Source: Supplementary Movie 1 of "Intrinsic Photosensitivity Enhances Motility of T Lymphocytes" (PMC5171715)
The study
The authors ask whether T lymphocytes, which are abundant in skin, respond to light. They expose cultured human and mouse T cells to light of set wavelength and dose and measure intracellular calcium, signalling proteins and cell movement.

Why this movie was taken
It is part of the basic calcium measurements. It shows a field of many Jurkat cells (a human T-cell line) loaded with the calcium dye Fluo-4, which fluoresces more strongly when intracellular calcium rises. Cells were kept in the dark for 90–120 min on glass coverslips, loosely attached, before imaging. Blue light (5 mW per square cm) is both the treatment and the light that excites the dye. Single panel in false colour; no colour key is given, but the scale appears to run from black and blue (low signal) through green, yellow and red to white (high). Playback is 7.5 times real speed; the frame interval, total duration and scale are not stated, and no clock or scale bar is visible in the first and last frames.

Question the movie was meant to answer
What, if anything, happens to intracellular calcium in Jurkat cells during blue-light irradiation, and how does it vary between cells and over time?

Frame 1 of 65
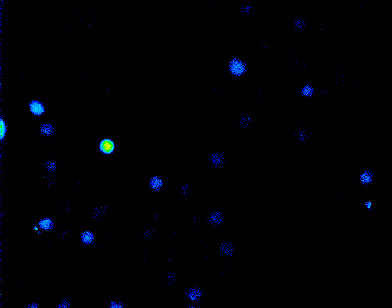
These Jurkat cells are sitting near rest, with most holding cytosolic calcium so low that Fluo-4 barely outlines them. In T cells generally, resting calcium is around 100 nM, because pumps in the plasma membrane and endoplasmic reticulum (ER) keep clearing it against steep gradients. When the T-cell receptor is engaged, Lck and ZAP-70 activate PLCγ1, which makes IP3. IP3 opens ER channels, and the emptied store then signals through STIM1 to open Orai1, letting calcium in from outside. Sustained or repeated rises drive NFAT-dependent transcription and alter motility.

No antigen is described here, so the experiment asks whether blue light alone can engage any of this machinery, perhaps through light-absorbing flavins and the oxidants they generate. Because the same light excites Fluo-4, exposure has already begun and this frame is only an approximate dark baseline.

The cells are rounded and separate, as expected for loosely attached lymphocytes. They already differ: many are faint, several are moderately brighter, and one is far above its neighbours. That cell may be having a spontaneous calcium rise, may be damaged, or may simply hold more dye, since Fluo-4 is not ratiometric. Changes within each cell over time will be more informative than these starting differences.

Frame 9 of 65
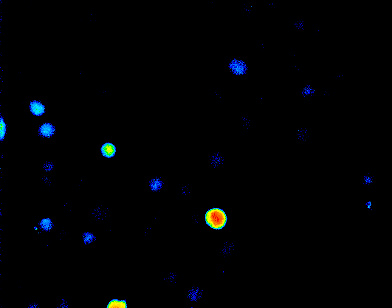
Individual Jurkat cells are now firing calcium rises one at a time, while most of the population stays quiet. In the left-hand group, a previously faint cell climbs first, reaches its peak within two frames (frames 3–4), then loses most of that rise by frame 9. A cell at the bottom edge follows and stays high, and a third, near the centre of the field, stays low until frame 7, then jumps and is still climbing. Their apparent swelling is mostly dim cell margins crossing the display threshold.

The staggered starts among separated cells argue against a stimulus artefact or a spreading signal. They suggest each cell crosses its own threshold, probably when IP3 receptors open regeneratively and release ER calcium. Pumps would drive the first cell's decline, which takes about three times as long as its rise, while Orai1 entry could sustain the edge cell; Fluo-4 cannot separate these sources. Without a dark control, spontaneous firing also remains possible: T cells elsewhere show spontaneous calcium transients without antigen (PMC5747518).

The cell that began brightest barely changes, so high dye loading or persistently raised calcium now fits better than a brief spike. Several quiet cells dim slightly, probably through bleaching.

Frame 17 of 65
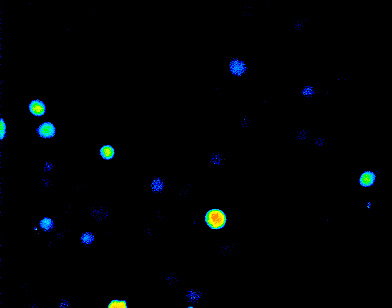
Two more Jurkat cells have joined the response, and another is now rising for a second time. One new responder, at the far right edge, climbs gently from about frame 10 to 14, then steeply by frames 16–17. Such a slow foot before a fast upstroke fits IP3 receptors leaking calcium until calcium itself recruits more receptors to open, although gradual Orai1 entry could look similar.

In the left-hand pair, the lower cell, which fired first, bottoms out around frames 11–13 and then rises again; its upper neighbour holds steady until frame 15 and roughly doubles its displayed signal by frame 17. Decline and re-rise suggest an oscillation, probably cycles of release, pump clearance and store refilling. In antigen-stimulated Jurkat cells, oscillations are driven by CRAC-channel entry as well as IP3 receptors (PMC10641176), so entry may also cycle here. Contact signalling within the pair is possible, but cannot explain the distant cell, and most other cells stay quiet, ruling out a field-wide brightness change.

The responder near the centre of the field peaks at frame 10, eases back slightly and then holds a plateau, as does the bottom-edge cell, so calcium influx is probably balancing extrusion. The initially brightest cell hardly changes.

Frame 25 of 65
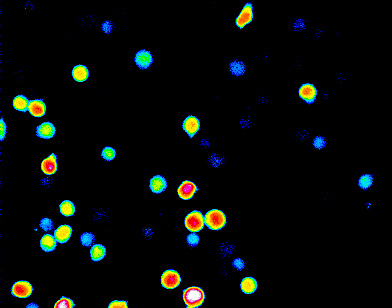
The Jurkat population has moved from scattered firing to a recruitment burst, with many cells driving cytosolic calcium up within a few frames. Single cells fire from about frames 18–22, then many more join by frame 24, and the number of clearly raised cells roughly triples across this interval. Starts this clustered after a quiet delay make independent spontaneous firing less likely. They fit a shared, accumulating stimulus, probably light-generated oxidants such as H2O2 activating Src-family kinases, PLCγ1 and IP3-driven release at slightly different cell thresholds. A diffusible signal or phototoxic stress remains possible, but isolated cells fire without an orderly front.

Most upstrokes take only one to three frames, as regenerative ER release would. Responses then diverge: a right-hand cell leaps from near-invisibility at frame 18 to only a low peak and fades, a lower-left cell peaks near frame 22 and partly recovers, the right-edge responder falls substantially, and a bottom cell saturates the display. Several cells stay dim throughout. The initially brightest cell eases only slightly further, so bleaching is modest unless rising calcium masks it. Some responders look pointed, but that polarity may simply have been invisible at rest.

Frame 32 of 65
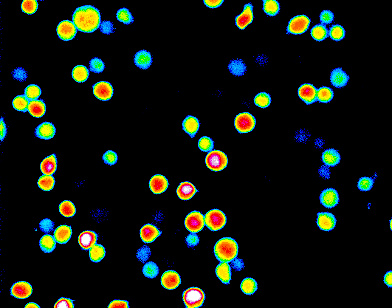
The Jurkat population is now in its main recruitment phase: dozens of cells that were almost invisible at frame 25 have raised their calcium, including new groups along the top and right. Most still climb in roughly two to four frames. One mid-field cell idles faintly until frame 29, then reaches near-maximal signal by frame 31, as expected if slow priming ends in regenerative ER release.

Later courses differ. A large lower cell peaks around frame 29 and eases back, and two right-hand cells also weaken, probably as pumps and mitochondria take up calcium. Many earlier responders hold, suggesting that Orai1 influx sustains them.

Dim cells touching bright ones do not necessarily fire, so contact or a locally released signal is not sufficient. The spread of delays fits a cumulative light dose meeting different cell sensitivities; uneven illumination could contribute. A few cells stay low or dim further, so the response is widespread but not universal. Sustained plateaus could also reflect photodamage, but intact outlines and partial recoveries argue against wholesale membrane rupture.

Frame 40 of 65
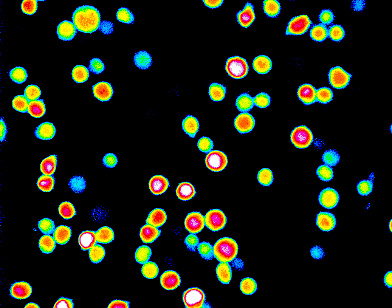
The Jurkat population is now mostly in a sustained high-calcium state, while late cells keep joining it. In the upper right, a dim cell fires by frame 35, two larger neighbours surge between frames 35 and 37, and a cell beside them jumps by frame 37. Another, lower in that group, glimmers from frame 35 and takes off only at frame 40. Late cells can peak as high as early ones, so delay seems to reflect how soon a cell reaches threshold rather than how strongly it can respond.

Responses are still graded: a lower-right cell makes only a moderate rise near frame 37 and loses almost half of it by frame 40, perhaps because its store release is weak or Orai1 does not sustain it. Raw brightness also reflects cell thickness and dye content.

Most earlier responders hold or climb further, as continued influx or failing extrusion under light stress would allow. The grouped starts could involve a local signal, but it does not force a full response: a cell beside one of the brightest late responders, which had already fired weakly at frame 18, makes only another low rise around frames 34–35 and is nearly dark again by frame 39.

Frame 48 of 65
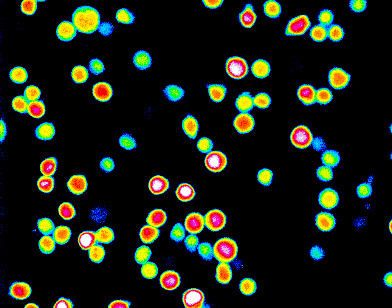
Recruitment has slowed to a trickle of late cells while the rest of the Jurkat population holds its raised calcium, probably because few responsive cells remain below threshold. A left-hand cell surges between frames 40 and 41, peaks around frames 43–44 and then eases back, as expected if a burst of ER release gives way to pump clearance and partial Orai1 support. An upper-central cell rises from near-invisibility to a lower peak at frame 45 before falling, a lower-central cell climbs around frames 46–47, and another mid-left cell appears only at frame 48.

Other cells fire again. A right-hand cell that had lost half its first signal surges back between frames 46 and 48, and a new responder at the top edge dips and re-rises within five frames. This fits release that repeats once stores refill, with CRAC entry perhaps cycling too, as in antigen-stimulated Jurkat cells (PMC10641176). One right-hand cell gives only a weak transient around frames 44–45, and the weak responder beside a bright neighbour makes another low rise. Most of these latest responders peak below typical earlier ones; weaker stores, partial emptying during the wait or less dye could explain this.

Plateaus this stable suggest that influx and extrusion are balanced, though light-impaired extrusion remains possible. Two already bright central cells become more angular, perhaps through calcium-sensitive actomyosin activity.

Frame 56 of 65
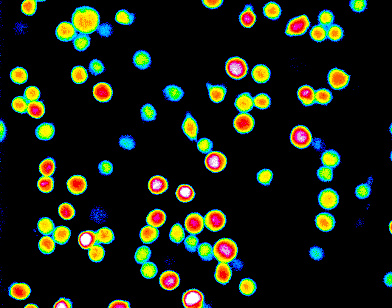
The Jurkat population is largely holding its raised calcium, but a few of the last silent cells are still crossing threshold. A left-of-centre cell glimmers at frame 49, is near its peak by frame 51 and is already declining by frames 55–56. This fits a burst of regenerative ER release that Orai1 influx only partly sustains. A cell beneath the largest upper-left cell stays nearly invisible beside its bright neighbours until about frame 52, then surges by frame 55. That long silence again suggests its own threshold, rather than contact, sets the timing.

Both reach only moderate signals, like the other recent responders. The mid-left cell that fired at frame 48 gives up about 40% of its displayed signal by frame 51, too abruptly for bleaching alone, then settles on a low plateau; it probably clears calcium effectively but keeps some entry. A faint cell beside a large lower-right responder jumps again at frame 49, one of several low rises and falls since about frame 25, so a cell can keep oscillating at low calcium beside a neighbour on a high plateau.

Several plateau cells weaken slightly, through extrusion, waning influx or dye bleaching. A central responder grows more pointed at both ends while its calcium stays high. This visible shape change supports cytoskeletal remodelling, though calcium need not be its cause.

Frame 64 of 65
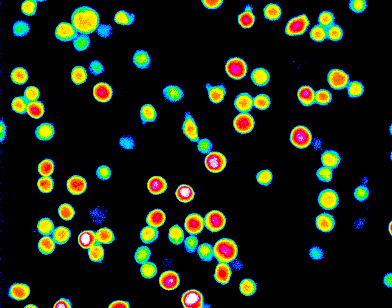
Even at the end of the exposure, a Jurkat cell that had been silent throughout can still fire. Beside a large, steadily raised cell in the upper right, a cell near the detection limit shows a faint foot at frame 63 and reaches a moderately high signal by frame 64. That jump fits regenerative ER release after long priming, and shows that silence so far did not mean inability to respond. Whether Orai1 influx will sustain it cannot yet be judged.

An upper-left cell instead climbs over about five frames to a low level near frames 60–61 and then stays there, suggesting weaker release or slow influx. The left-of-centre cell that fired around frames 50–51 and then declined rises a second time, gradually from frame 58, and regains its first peak by about frame 63. So slow a recovery looks more like entry regaining the upper hand than a second burst of ER release.

Most plateaus persist, so calcium is not returning to rest under continued light. The brightest cells, including one in the upper centre, dim modestly; waning influx, extrusion or bleaching could each explain this. A few cells remain very dim.

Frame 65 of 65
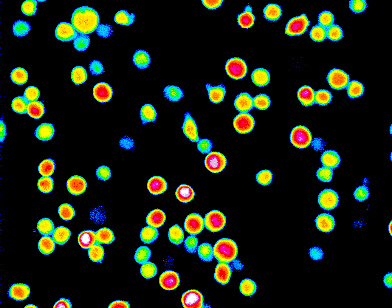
The Jurkat population ends the exposure with its calcium still raised, and almost nothing changes over this single interval. The last cell to fire, beside the large steady cell in the upper right, keeps its new signal and edges slightly higher, so its release has not yet been cleared; one more frame cannot show whether Orai1 will sustain it. Two very dim cells, each beside a bright responder, brighten slightly. Both had already risen and fallen several times over the same low range, so this is more likely another small cycle than the foot of a full upstroke. Another dim cell near the right edge fades a little.

Across the movie, cells under blue light raised calcium after very different delays, and most then stayed high. That fits a cumulative stimulus meeting cell-specific thresholds, with influx balancing extrusion. This movie alone cannot identify the photosensor or calcium source, nor separate signalling from light stress without dark and calcium-free controls.

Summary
Resting Jurkat cells keep cytosolic calcium low by pumping it out and into the ER. Release through IP3 receptors, followed by Orai1 entry, can raise it. Under blue light these cells left rest asynchronously. At frame 1 most were barely detectable with Fluo-4. A few fired between about frames 3 and 17, many joined from about frame 23, and most visible cells were high by frame 40. Half of the 78 cells I could follow passed half of their own peak by frame 28, and the middle half of the population did so between frames 24 and 33. Late cells still fired up to frame 64.

Upstrokes often took one to four frames, as regenerative release would, whereas most raised signals lasted until frame 65, probably because entry balanced extrusion. Some cells peaked and partly recovered, a few rose only weakly, and some stayed dim. About a dozen clearly fell and rose again, and two faint cells cycled repeatedly at low signal, but the population never oscillated together. Staggered delays fit an accumulating stimulus, perhaps light-generated H2O2 acting through Src-family kinases and PLCγ1, but the movie does not show that pathway.

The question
Intracellular calcium rises in most visible Jurkat cells during blue-light irradiation, and usually stays raised. The movie shows this clearly: compare frame 1 with frame 17 (few responders), frame 40 (most responding) and frame 65 (still raised). Cells differ in delay, peak and persistence, and a minority remain dim.

The movie answers only partly beyond that description. Without a dark or other-wavelength control it cannot prove that light is the cause, although the delayed, clustered recruitment supports it; T cells elsewhere show spontaneous transients without antigen (PMC5747518). Fluo-4 is not ratiometric, so brightness gives no calcium concentration. Cells below detection hide the true responding fraction, and the unstated frame interval prevents delays in seconds.

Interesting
Resting signal predicted delay only weakly. Cells detectable at the start fired somewhat earlier (median frame 25, against about 30 for undetectable ones), yet several of the brightest were still quiet at frame 17 while a fainter central cell had fired. Resting signal went more closely with peak signal, as dye content would dictate, while another property probably sets threshold. Moderately sure; test with a ratiometric dye or genetically encoded sensor, tracking every cell.

The initially brightest cell never joined the response. Its signal dipped by about a tenth on the display scale, recovered, and ended slightly above its start while the cell shifted by nearly two cell diameters; most neighbours moved far less. It may be a small, heavily loaded or already compromised cell with calcium fixed at a raised level; the movie cannot choose. Its movement could be migration or flow of a loose cell. Low confidence; test with ionomycin, a viability dye and beads.

Some raised cells changed shape: a central one became spindle-like, from about 1.2 times as long as wide at frame 40 to 1.7 at frame 56, while a pointed left-hand cell rounded up. In the study's companion movies, a single cell's calcium rises before it becomes protrusive, and cells filmed before and after blue light extend broader protrusions afterwards, so remodelling after light is plausible. Whether calcium or light stress drives it is open; test with BAPTA, catalase, myosin inhibition and a viability dye.

